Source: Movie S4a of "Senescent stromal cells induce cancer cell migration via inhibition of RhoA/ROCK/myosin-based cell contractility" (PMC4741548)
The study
The authors collect serum-free conditioned medium from human fibroblasts made senescent with bleomycin (Sen CM), put it on cultured T47D human breast cancer cells, and test how the secreted factors affect cell shape, the cytoskeleton, traction forces and movement, using drugs against microtubules, actin and the Rho/ROCK/myosin II pathway.

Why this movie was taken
It belongs to the set testing actomyosin drugs in the presence of Sen CM. The treatment is most likely Sen CM + 250 nM latrunculin B, which inhibits actin assembly. The file has no caption; this was inferred from file order, and another drug of the same set (such as the Rho inhibitor CT04) cannot be ruled out. Single panel, phase contrast, no fluorescent marker. The methods state a 10x objective, one frame every 15 min for 36 h, with cells exposed to the medium condition for 24 h before live imaging. The printed clock runs from 00:00 to 36:00 h. No scale bar is given.

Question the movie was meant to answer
What do the shape, extensions and position of a T47D cell do over 36 h in Sen CM when this drug is present?

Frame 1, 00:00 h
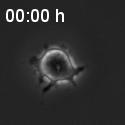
A single T47D cell, a luminal breast cancer line that usually grows in cohesive epithelial patches, sits here without visible neighbours, in medium carrying the factors that senescent fibroblasts secrete. Its shape depends on a balance. Actin polymerization pushes the edge outward, myosin II under Rho/ROCK pulls on actin anchored at adhesions, and microtubules resist compression and can support long processes. In other epithelial cells, senescent secretions, rich in cytokines and proteases, loosen cell contacts and favour motility. The drug, probably latrunculin B, sequesters actin monomers, so the movie asks which shape changes and movements survive when this arm of the balance is weakened.

The cell has already had 24 h in this medium condition, so this is not an untreated baseline. Its body is thick and rounded, with the bright phase halo of a tall, poorly spread cell, and no broad lamella is evident. Several short processes nevertheless radiate from it; the two stoutest lie toward its lower side, one apparently tapering into a faint thread. Between them the margin runs straight or slightly inward, as if held at discrete attachment points. Such processes could be microtubule-supported extensions, or remnants left as the edge retracted; one frame cannot separate these.

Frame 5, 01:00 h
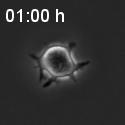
The cell is actively remodelling its processes while its body stays rounded. The process on the lower right lengthens, mostly within the first 15 minutes, and a new one with a dark, widened tip is established at the upper right by 30 minutes and persists. Meanwhile, the small projections at the upper left disappear, and the broad one on the left comes to a point, shrinks, then re-forms as a slim rod. Growth and loss side by side weaken the idea that all the processes are passive retraction remnants.

If the drug is latrunculin B, actin assembly is probably reduced rather than abolished, with microtubules perhaps supporting the longer extensions; phase contrast shows neither polymer. The margin still curves inward between some processes, consistent with residual cortical tension between attachments. The body and lower processes shift slightly upward together, so without a fixed landmark, stage drift cannot be separated from migration.

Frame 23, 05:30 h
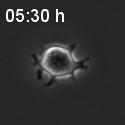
The cell keeps probing its surroundings through a few thin processes without moving off. The lower-left process stretches into a long taper by 02:30, then pulls back within the next 15 minutes; it sends out only a thin thread around 04:00 and does not regain its former reach. By 03:15 the single spike on the right has a side branch, and it becomes a forked process with a short, thick stem, still branched at 05:30. Tips therefore turn over within an hour, while most bases keep their places around the cell, probably near lasting adhesions.

The body changes from nearly round to more angular, its corners drawn toward these bases and its margin straight or concave between them. That fits tension acting between anchors, but it does not show how much contractility remains: in U2OS cells, edges can arch inward between attachments without myosin IIA contractility [PMC8391736]. Forking could reflect local actin-driven protrusion, microtubules entering separate tips, or uneven retraction of a wider extension; phase contrast cannot decide. No broad lamella forms, and the body shows only small back-and-forth shifts, so the earlier upward shift did not become sustained migration.

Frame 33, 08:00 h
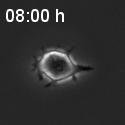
The cell is consolidating its outgrowth into one dominant process, giving it a clearer asymmetry. The right-hand process is still forked at 06:45, is a single tapered shaft by 07:15, and lengthens mainly between 07:30 and 08:00. One branch may have withdrawn while the other persisted, or both may have merged. Microtubules filling the shaft could stabilise it even if actin assembly is reduced, but residual actin-driven growth could also extend it.

Most other processes become slimmer or shorter, although fine new projections appear along the upper margin. After 07:30 the body moves downward by roughly a tenth of its width, while the right-hand and lower-left tips hold nearly still. Stage drift alone therefore cannot explain the shift. The body is probably being pulled between anchors by residual tension, consistent with its straight margins. It is not following the long process, so this elongation has not yet become directed migration.

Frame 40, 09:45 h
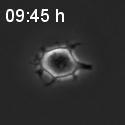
The cell now divides its outgrowth between two processes, so the single dominant process described at 08:00 was only temporary. The upper-right process lengthens within 15 minutes, thickens into a dark club by 09:15, then thins to a fine tip by 09:45. The right-hand process stops advancing, and its taper becomes a shorter, blunt end. Fast extension followed by thickening suggests that a thin protrusion forms first and cytoplasm, possibly with microtubules, fills it afterwards. Residual actin assembly could drive that first step if latrunculin B is present.

The body moves up and slightly right, reversing much of its earlier downward shift. The lower-left tip stays nearly still while its shaft lengthens, so this process is probably being drawn out from an anchored tip as the body moves away, rather than growing outward. Straight or concave margins between processes still fit residual tension. The body therefore seems to shift within its ring of attachments without yet migrating away.

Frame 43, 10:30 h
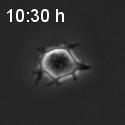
The cell shifts new outgrowth to its lower side, adding branches at existing attachment sites while the body stays in place. A short second projection appears by 10:00 beside the base of the anchored lower-left process and persists. The neighbouring process on the left stays compact until 10:15, then by 10:30 has sent out two diverging arms, one clearly longer, and the small lower-right process also extends. Several fine projections on the left margin meanwhile fade.

Extension this fast probably needs residual actin assembly at these sites, with microtubules possibly entering the arms later. Starting from existing bases suggests that adhesions there favour new protrusion, though phase contrast does not show adhesions. The right-hand process keeps its reach while its blunt end narrows to a point, so it is reshaping rather than withdrawing. The margins between processes remain straight and meet at sharper corners, as expected if cortical tension persists. With outgrowth spread around several sides, no single front dominates, which may help explain why the cell does not migrate away.

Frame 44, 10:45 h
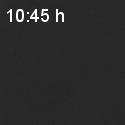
The cell's state cannot be read at 10:45. The body, its halo and every process are missing at once, and the field is uniformly blank at close to its usual background brightness. Light therefore probably still reached the camera, so an empty or badly out-of-focus field, or a blank frame in the file, is more likely than something the cell did.

Real disappearance would mean detachment, or death followed by floating away. Adherent cells usually withdraw their processes and round up first, often leaving retraction fibres or debris. At 10:30 this cell showed no such prelude: it was still extending arms on its lower side, and its straight margins suggested tension between several attachments. Sudden detachment within 15 minutes, or a shift of the field, cannot be strictly excluded from one blank frame. If the cell reappears in place with the same attachment sites, the gap was technical. Until then, this interval says nothing about how the drug affects adhesion, survival or movement, and the earlier picture of an anchored, non-migrating cell stands.

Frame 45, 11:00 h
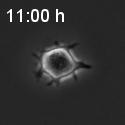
The cell is still alive and attached, so the blank field at 10:45 was a technical gap. A cell that had died or detached would not be expected to return within 15 minutes in roughly the same place, with processes on the same sides. What happened during the missing frame cannot be ordered.

The body is now distinctly polygonal. Its corners point toward the right-hand process and the forked process at the lower margin, with straight edges between them. This fits tension acting between anchors, but shape alone cannot say how much actomyosin the drug has left active. The right-hand process is the stoutest, tapering from a broad base; cytoplasm and perhaps microtubules may be filling it. On the left, the two diverging arms seen at 10:30 are no longer distinct, leaving a blunt, dark process, so they probably withdrew or merged, and a small dark knob now stands on the upper margin. Short processes still surround the cell without a broad lamella, so it remains multipolar, with no sign of sustained migration.

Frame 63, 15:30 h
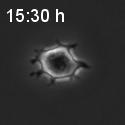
The cell settles into a longer-lived arrangement of anchors and renews mainly the fine ends of its processes. The stout right-hand process keeps nearly the same reach for 4.5 h, so it is far more stable than the earlier extensions. Lasting adhesion, perhaps with microtubule support, could explain that.

The left side is the busiest. A short, dark process appears there by 12:30, fans into several tips by 13:15, and is a compact club at 15:30. The process just below it shrinks around 13:15, then regrows into a beaded extension. The projection at the top lengthens by 14:00 and has withdrawn by 15:30. This turnover suggests that local actin assembly persists if the drug is latrunculin B, though phase contrast cannot show it.

On the lower margin, the bottom process dwindles to a faint thread around 14:15 to 14:30, then re-forms near the same site and is a dark club by 15:00, so the site outlasts its process. The lower-right spike fades meanwhile, and by 15:30 the lower margin runs straight between two corners. The polygon is being reshaped as its anchor points change, as expected under tension. With processes holding on opposing sides, the body stays in place.

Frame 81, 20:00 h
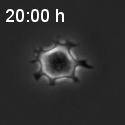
The cell is strengthening its ring of anchors rather than building a front. The lower-right corner, only faint spikes at 15:30, becomes a stout, dark foot by 19:15. The beaded lower-left extension reaches furthest at 15:45, compacts by 17:00 and ends as a short, broad club, while the bottom process finishes blunt. Cytoplasm has probably gathered in these short feet, perhaps around longer-lasting adhesions. The left-hand club, in contrast, thins to a spike by 16:15, and the neighbouring upper-left projection becomes branched, so fine protrusion continues, probably with residual actin assembly.

The lower margin, straight at 15:30, now arches inward between its two feet, and the body is nearly hexagonal. Such arcs fit tension between fixed points, but they also form in U2OS cells without myosin IIA contractility [PMC8391736], so shape does not prove that myosin II remains active. The right-hand process has held for about 9 h, its tip changing only by small fluctuations and short side branches around 17:15 and 18:45. With anchors on every side, the body stays in place.

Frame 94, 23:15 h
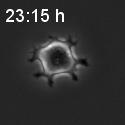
The cell keeps its ring of anchors but its body shifts within it, moving upward by roughly a tenth of its width. The drift begins slowly around 21:30 and continues to 23:15. The lower-left and bottom tips hold nearly still while their short clubs become distinct shafts. These processes were therefore probably drawn out as the body moved away, as in the earlier shift, and stage drift alone cannot explain the movement.

Along the upper side, a pair of knob-tipped projections forms by 22:15, and only one remains distinct at 23:15. The left-hand spike thickens into a club by 21:30 but frays into fine tips by 23:00, with the margin below it arching inward, so this contact is still being renewed. New outgrowth on this side may add pull, but slackening elsewhere could also shift the body. The long-lived right-hand process keeps its base while its taper becomes a shorter, blunt club, so it is stable as a site rather than in its tip. Residual actin turnover and tension fit this behaviour; no front has formed.

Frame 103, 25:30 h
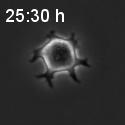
The cell keeps its ring of anchors and continues its slow drift within it, moving upward by a little over a tenth of its width and, from about 24:30, also to the right. The lower-left and bottom tips barely move, while their shafts lengthen and come to share a thick, dark base, so these processes are probably still being drawn out between fixed tips and a receding body. The lower-right process also changes from a club to a long spike, but its tip advances outward, so it is growing as well as being stretched.

On the upper side, the faint top projection has become a dark knob by 24:30 and then extends upward by 25:30. Fine hairs beside the left-hand process vanish by 24:00 as it becomes a stouter, straighter foot. A few thin protrusions thus seem to be kept and filled while others are lost, probably with residual actin assembly and perhaps microtubule entry. The margins stay straight or concave between feet, as expected under tension. The body has now drifted in one direction for about 4 h, yet anchors persist on all sides, so it is being displaced within its footprint rather than crawling away from it.

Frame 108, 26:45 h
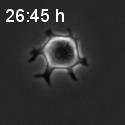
The cell body keeps moving within its anchors, shifting up and to the right by roughly a tenth of its width over 75 minutes. The left and lower-left tips hold nearly still while the left shaft lengthens and narrows at its neck and the arch between the lower feet deepens, so both attachments are probably being drawn out under residual tension. The lower-right spike shortens to a blunter foot by 25:45, so its outward growth was brief.

The upper edge renews its protrusions fastest. The upper-left projection sends up a knobbed tip at 25:45 that soon shortens. At the upper-right corner, the upward knob shrinks as a sideways spike appears by 26:00; that spike then fades, and an upward knob stands out again at 26:45. Such turnover probably needs residual actin assembly, even with latrunculin B. These short-lived protrusions could help pull the body upward, but slackening below is equally possible. The lower anchors have not released, so the cell remains tethered.

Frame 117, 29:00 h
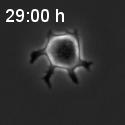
The cell loses one arm of its lower-left anchor while extending on the opposite side, and its body shifts right by a little under a tenth of its width. The lower-left process's sideways arm shortens from about 27:30 and is only a nub by 28:30, leaving the downward arm attached. The right-hand process acts slightly earlier: it bends into a hook at 27:15, is clearly forked by 27:45, and has gathered into a pointed foot by 28:30. This old site therefore still supports new tips, probably through residual actin assembly.

Most of the body's shift falls between 27:30 and 28:30. Partial release on one side and pull from the other could together tip the force balance, though timing alone cannot show which leads. The left process merges its short branches into one hooked foot, whose neck lengthens as the body moves away.

Along the upper edge, the right knob extends at 27:00, splits by 28:00 and then shrinks, while the left knob thins. These protrusions do not become a leading front, and the upward movement largely stalls. Anchors remain all around, so the cell is still tethered.

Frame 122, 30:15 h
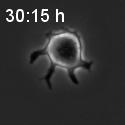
The cell holds its lower and side anchors while losing its attachment at the upper right. The knob there shrinks from 29:30 and is barely visible by 30:15, and the corner it held becomes a smooth curve. This rounding is what a tensed cortex would do once a local anchor weakens, although membrane tension or passive elasticity could do the same.

The body drifts up and slightly right by only about a twentieth of its width in each direction, while the left, lower-left and lower-right tips barely move. Because this drift continues as the upper-right knob fades, that projection is unlikely to be the main source of pull, which weakens the earlier suggestion for this corner.

Fine tips still turn over. The right-hand process grows a downward branch by 29:15, loses it by 29:45, and keeps its base. A faint thread marks the site of the lost lower-left arm, so probing there may be resuming, probably with residual actin assembly. The cell remains tethered.

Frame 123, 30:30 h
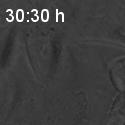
The cell's state cannot be read at 30:30. Its body, halo and all its attached feet are gone at once, replaced by faint lines, a curved edge and soft smudges scattered across the field. These do not match the cell's anchor sites, so the frame most likely shows another stage position or focal plane.

A biological reading fits poorly. Abrupt flattening would be expected to leave a nucleus and an outline around the old footprint, and lysis or detachment would probably leave debris or retraction fibres at the feet. At 30:15 the cell was still held by several dark feet, and only its upper-right contact had weakened. The faint curves could be thinly spread cells elsewhere in the dish, but this cannot be confirmed. Sudden loss remains possible until the cell reappears, as it did after the blank frame at 10:45. This frame adds no evidence about adhesion, tension or drug action.

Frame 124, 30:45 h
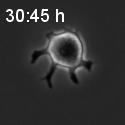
The cell is alive and still tethered, so the 30:30 frame was a technical gap and not lysis, detachment or sudden flattening. It returns with its hooked left foot, its lower-left and lower-right feet and its short right-hand foot, matching the sites described at 30:15. Such a set of anchors is unlikely to be lost and rebuilt within 30 minutes.

Attachment is now lopsided. The upper-right margin is a smooth, rounded curve with no distinct foot, and the upper left keeps only a small knob, while the margin between the left and lower-left feet arches inward. Anchors therefore no longer surround the cell as they did at 29:00. The body nevertheless has not been drawn down onto its feet. The shafts may resist compression, perhaps through microtubules, or the underside of the body may also adhere; phase contrast shows neither. The lower-left foot's fine side thread persists, so probing there probably continues.

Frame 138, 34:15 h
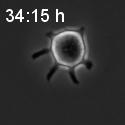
The cell regains an anchor-like corner at the upper right while simplifying its older feet, so the lopsided arrangement of 30:45 was temporary. A new projection appears there by 32:30 and persists, and the rounded margin beside it becomes angular and straight. This reversal supports the idea that local attachments shape a tensed cortex, though membrane tension could contribute. Making the projection probably needed residual actin assembly.

The left foot gradually loses its hooked toe and becomes a straight rod. Its side contact probably let go, letting tension align the shaft with the body. The lower-left foot loses its side thread by 31:15, so probing there was not sustained, and its tip pulls back between 33:00 and 33:45. The right-hand foot compacts into a knob, while the lower-right tip holds.

The body drifts right and slightly up by just under a tenth of its width. This began before the upper-right projection appeared, so that projection cannot have started it. The cell remains tethered.

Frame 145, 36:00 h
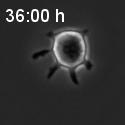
The cell ends the movie alive and tethered, with its older feet nearly static and renewal limited to fine tips. The left and lower-right tips stay put while the body edges right by only a few hundredths of its width, and the left shaft's neck narrows, consistent with slow drawing-out under residual tension. The lower-left foot shortens slightly.

The upper-right projection turns outward and reaches furthest around 35:00, then shrinks to a faint knob, so the corner regained by 34:15 is still only weakly established. The right foot puts out a brief spike at 34:45 and loses it within 15 minutes. Such probing probably still needs some actin assembly, if the drug is latrunculin B.

Over 36 h, the cell kept remodelling short processes and formed no broad lamella. Its body held its place for about 21 h, then drifted persistently, first up and then right, by roughly two-thirds of its width without releasing its main feet. The outline of the body also grew by about a third in area from 08:00 to now, with no division; growth, swelling or withdrawal of cytoplasm into the body could each explain this. Opposing attachments and weakened protrusion could both limit migration; without control cells, this movie cannot attribute it to the drug or to Sen CM.

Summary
The cell keeps its shape through an interplay of protrusion, adhesion and tension: residual actin assembly probably extends thin tips, some tips become lasting feet, and a tensed cortex runs straight or concave between them. Microtubules may support the shafts, but phase contrast shows neither polymer. From 00:00 to 10:30, the T47D cell stayed thick-bodied while short processes extended, forked and withdrew, often within an hour. From about 11:00 to 20:00, longer-lived feet formed around it and the body became polygonal, nearly hexagonal by 20:00. Until about 21:30 the body only wobbled about one place. It then drifted persistently, first mainly up and from about 25:00 mainly to the right, ending roughly two-thirds of a body width away while its main tips held. The upper-right anchor faded by 30:15, returned by 34:15 and was faint again at 36:00, when the body was rounder with a few rod-like feet. Between 08:00 and 36:00 the outline of the body grew by about a third in area without division. The frames at 10:45 and 30:30 were technical gaps.

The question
The movie answers it partly. In this condition, the cell keeps a compact, thick body that alternates between rounded (00:00, 36:00) and polygonal (20:00), without a broad lamella. It makes and loses short extensions throughout; early ones are mostly fine or tapered (10:30), whereas later ones include longer, thick shafts (30:15, 36:00). The body stays tethered but is slowly displaced up and to the right, mostly between about 21:30 and 32:00, without a persistent leading front. The study's companion movies, identified by file order, give a rough comparison. The cell in Sen CM alone elongates, trails a process longer than its body and travels more than two body widths; the cell in control medium stays round, without processes, and hardly moves. The cell here lies between them: it still makes processes, but they stay short. The likely CT04, Y27632 and blebbistatin movies show much longer, thinner processes, so latrunculin B remains the best match here. Each condition is one chosen cell, with 24 h of prior exposure, so the effect of the drug is suggested rather than shown.

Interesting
1. Some sites outlast their tips. The right-hand process changed shape repeatedly, yet its site persisted from about 08:00 to 36:00. From 20:00 onward the body stayed at nearly the same distance from this tip while it moved away from the left and lower-right tips, as if swinging around the right foot. Long-lived adhesions may seed new protrusions and set the path of the body. I am confident of the persistence, less so of the cause. Imaging fluorescent paxillin with an actin reporter would test this.

2. Body shape follows anchor distribution. The upper-right margin rounded as its foot faded (30:15) and became angular when a projection returned (34:15). Residual actomyosin tension could explain this, as could membrane tension or passive elasticity. Inward arcs are weak evidence for myosin II activity: U2OS cells form them without myosin IIA contractility [PMC8391736], and concave margins also appear in the likely blebbistatin movie. Confidence is moderate. Laser-cutting one process, with and without a myosin II inhibitor, would compare recoil.

3. The body moves relative to nearly fixed lower and left feet, whose shafts lengthen. It may be pulled by weak upper contacts, pushed by microtubule-supported shafts, or shifted as tension slackens. I am confident of the movement but unsure of the force. Traction maps with labelled microtubules, followed by nocodazole, could separate these.

